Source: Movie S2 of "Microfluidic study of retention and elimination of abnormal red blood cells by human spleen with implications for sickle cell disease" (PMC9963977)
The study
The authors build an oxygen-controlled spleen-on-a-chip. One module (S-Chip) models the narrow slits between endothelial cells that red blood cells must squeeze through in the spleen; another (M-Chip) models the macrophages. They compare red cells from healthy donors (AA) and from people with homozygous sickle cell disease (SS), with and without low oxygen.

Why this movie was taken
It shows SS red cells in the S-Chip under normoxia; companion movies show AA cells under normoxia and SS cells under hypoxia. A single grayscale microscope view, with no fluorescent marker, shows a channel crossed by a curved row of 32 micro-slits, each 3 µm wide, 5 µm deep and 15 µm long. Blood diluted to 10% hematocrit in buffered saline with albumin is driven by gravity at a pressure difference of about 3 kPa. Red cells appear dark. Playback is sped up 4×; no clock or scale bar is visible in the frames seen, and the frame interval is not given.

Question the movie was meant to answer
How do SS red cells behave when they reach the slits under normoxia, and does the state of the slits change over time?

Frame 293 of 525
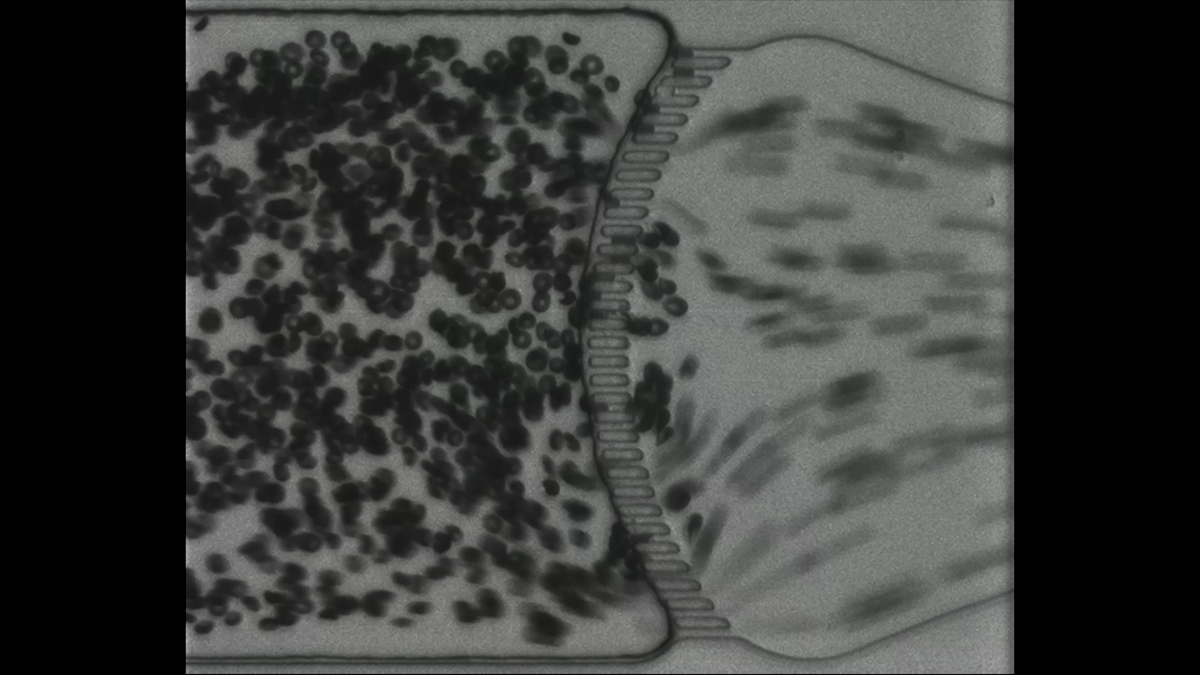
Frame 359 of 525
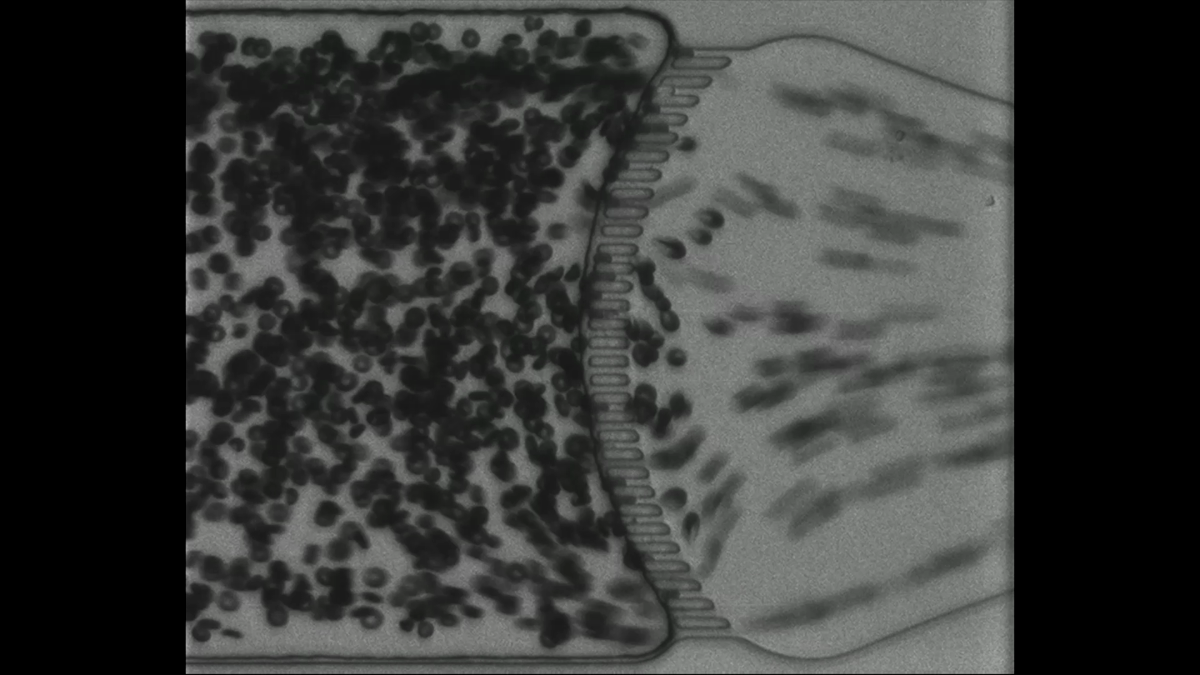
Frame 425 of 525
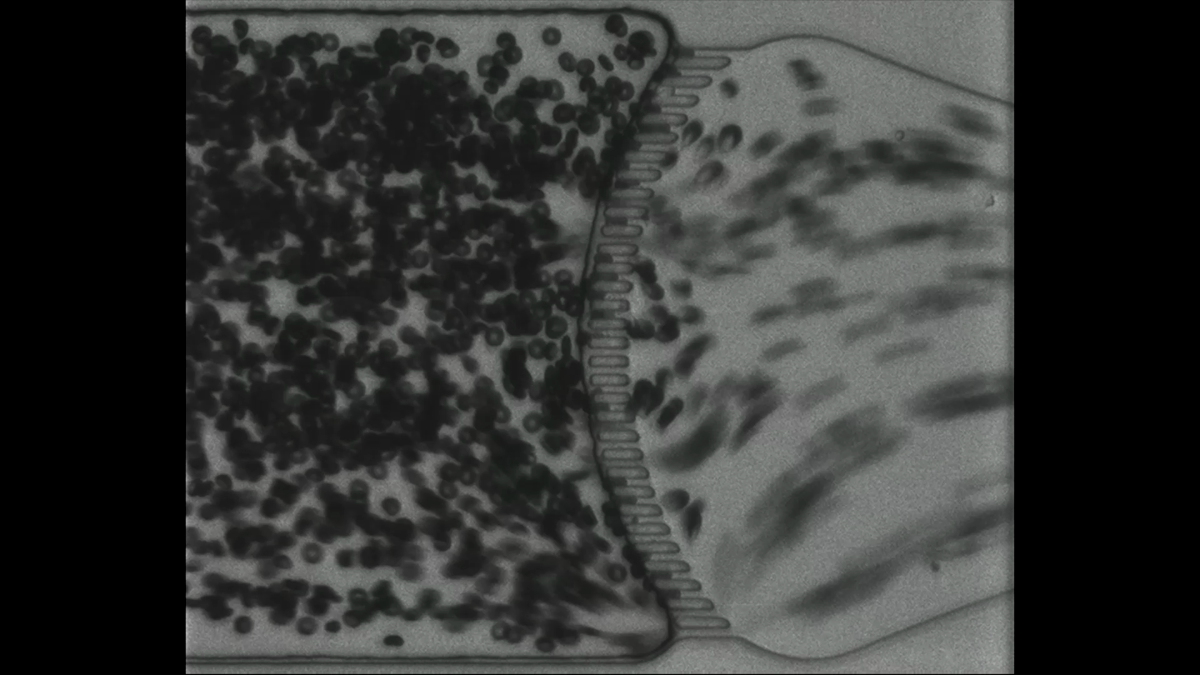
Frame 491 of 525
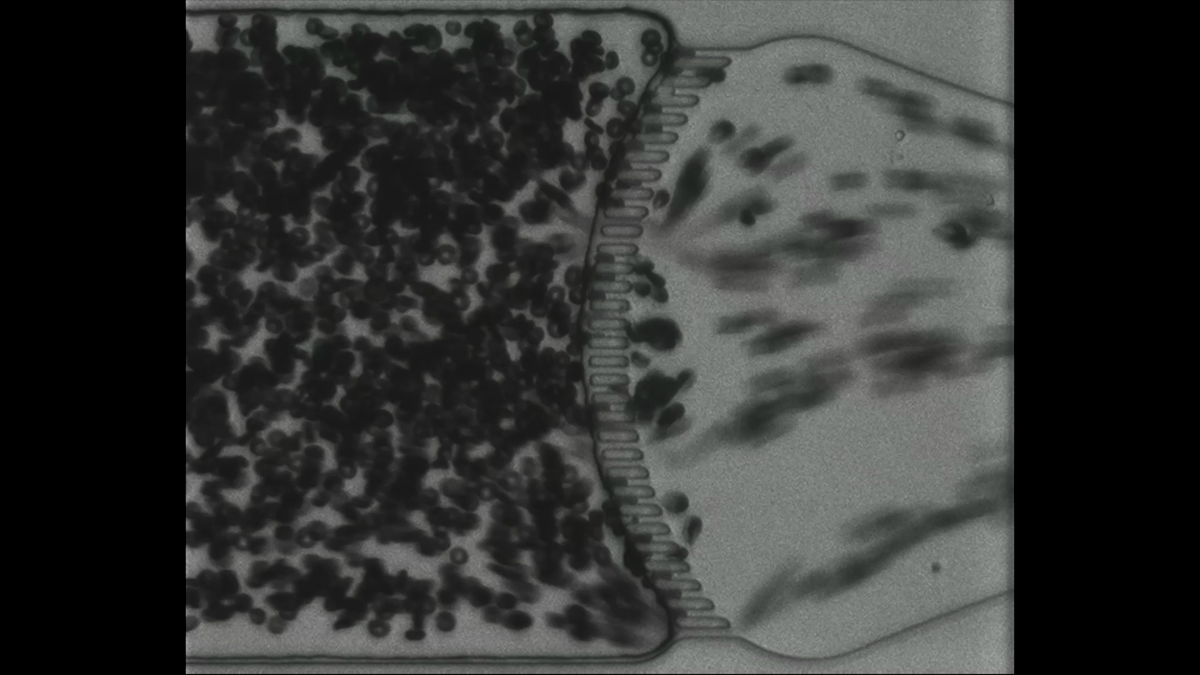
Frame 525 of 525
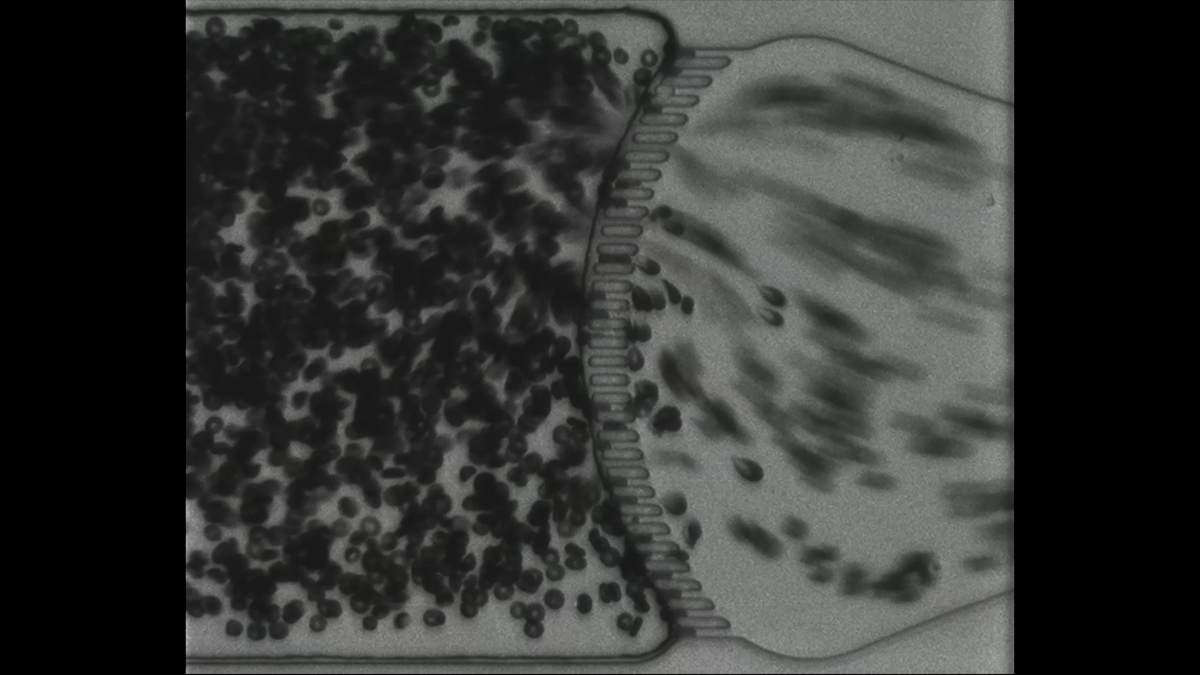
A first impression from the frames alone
Anchored teardrop cells swing with the stream, and one creeps downstream much more slowly than the flow. Seen: two adjacent teardrop cells stay sharp and at nearly the same distance from the row at frames 435, 450, 465, 480, 495, 510 and 525, while neighbours blur past. They shift sideways when the outlet stream changes direction. A third sharp cell moves steadily outward from about 450 to 495, far more slowly than nearby streaks. Established: red cells stuck to glass can draw out membrane tethers under shear (PMC8228733). Inference: the creeping cell may be lengthening a tether whose thin part is below resolution, and the cells that hold may have reached a force balance. If so, the chip is pulling membrane from cells that have just been through a slit. In a spleen, that could cost a cell surface area. The cause need not be sickle-specific, because the companion AA movie shows similar cells.

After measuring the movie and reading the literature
Red cells swing on unseen leashes past slits
After narrow spleen-like slits, three red cells followed in one sickle-cell movie hang in the outlet as if on invisible lines, swinging when the stream turns while drifting slowly outward; what the lines are made of was not seen.

No strand was seen in this movie, and the tests that could show one (membrane dye, a passivated outlet) cannot be run on it. What can be measured is how the cells move.

Most red cells that leave the slits streak away. From about frame 400, teardrop-shaped cells gather beside the upper slits, points upstream. Three were followed because they looked held, so they are not a census. A and B remain to frame 525; C moves outward from about frame 426 to the edge of the view around 497.

The outlet stream changes direction as slits clog or clear. All three cells swing with it at all three switches measured: down 67-99 px in frames 437-439, up 59-107 px by 491, and down again by 495. About 100 px is 40 µm. None joins the stream. Slow rolling along a wall does not easily explain this return, so an upstream link is the best reading.

The link lets out line. With position alone, the distance from the fitted pivot grows in 3 of 3 cells, 0.5 px per frame for A and B and 2.5 for C, with intervals excluding zero. Free cells nearby travel at least 43 px per frame. So A and B have not reached the force balance that the first reader proposed.

Where the line is fixed is less clear. The axes of A and of C fit a common upstream point better than every shuffle or shift, but this could partly reflect cells lying along a stream that fans out from the slits. A's axis pivot and position pivot differ by about 18 µm, and C's later axes give no pivot. The anchors are upstream, in or near the slit row, and perhaps on a movable jammed cell.

What the line is made of is untested. Membrane is the likeliest material, because flow lengthens tethers from adhered red cells (PMC8228733). Against it, averaging shows no strand, A's body area does not fall and C's falls by only 7%. A strand of protein or debris is a real rival: in healthy-blood Movie S1 one cell hangs at a speck that came first.

Held cells also appear by eye in all three other slit movies, so holding is not sickle-specific. Two well-followed healthy cells do not creep; with one movie per condition, no difference can be claimed.

The source text, Fig. 2 and Figs S1-S4 report blockage, not these held cells, which are visible but unlabelled in Fig. 2F. Red cell tethering is known and has been proposed for the spleen. What remains new is modest: three measured cases just beyond the slits of a spleen chip.

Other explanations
1. Slow rolling or sliding near a wall. For: cells are sharp; axes converging on the row are weak evidence, since any elongated cell lying along a stream that fans out from open slits would do the same, and shuffling does not exclude that. Against: 3 of 3 cells go sideways and come back, and A and B persist about 90 frames in flow of at least 43 px/frame. Likelihood 0.06.
2. Body stuck directly to glass or PDMS. Against for these three: they move about 40 µm. It fits several cells in S3 and S4 that look fixed. Likelihood 0.01 here.
3. Non-membrane strand (protein, DNA, fibre, debris). For: in AA movie S1 one cell hangs at a speck absent in frames 1-30 and present from 60-90, before the cell; no area loss in A. Against: smooth lengthening in 3 of 3 cells. Likelihood 0.25.
4. Tail caught on another red cell lodged in a slit: changes the anchor, not the link; dark cells sit at these exits. A movable anchor could also explain A's two pivots. Not separable; about 0.3 within the best explanation.
5. Drift, editing or compression. Against: a check and adjacent frames in a check. Likelihood 0.01.
6. Sickle-specific adhesion. Against: AA cells are held too. For: creep was measured only in SS blood, and 2 of 2 well-followed AA cells do not creep. One movie per condition cannot decide.

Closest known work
Nearest opened: PMC8228733, a review describing Hochmuth's red cells adhered to glass whose tethers lengthen steadily above about 0.15 Pa, and proposing tethering and vesiculation at splenic slits, largely by simulation. Same: red cell, point attachment, flow-driven lengthening, spleen argument. Left as new: lasting hold, swing and slow outward creep just beyond the slits of a spleen chip, in 3 cells of one movie.
Abstracts only: PMC9284186 (cyclic slit passage makes red cells more spherical); PMC10032539 (extensible nanotubules hold Trypanosoma cruzi in flow); PMC4928115 (neutrophil tethers 2-30 µm in a PDMS chamber).
PMC10622898 (splenic filtration physics) could not be opened; original Hochmuth papers were not found.

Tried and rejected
Template tracking and nearest-blob linking jumped between visible cells; replaced by hand-seeded positions. Fixed-length pendulum: worse in 3 of 3 cells. A single exact pivot: failed for A by disagreement of axis and position fits, and for C because its later axes and positions do not fix a point. Strand imaging by temporal percentiles: nothing seen, no positive control. Shrinking body: C -7%, A none, few frames. S1 cells c3 and c4 matched only 54 and 53 frames and are not used. Lengths in µm are not claimed exactly: A's distance in early to last frames is 32-62 µm from the axis pivot but about 49-67 µm from the position pivot.

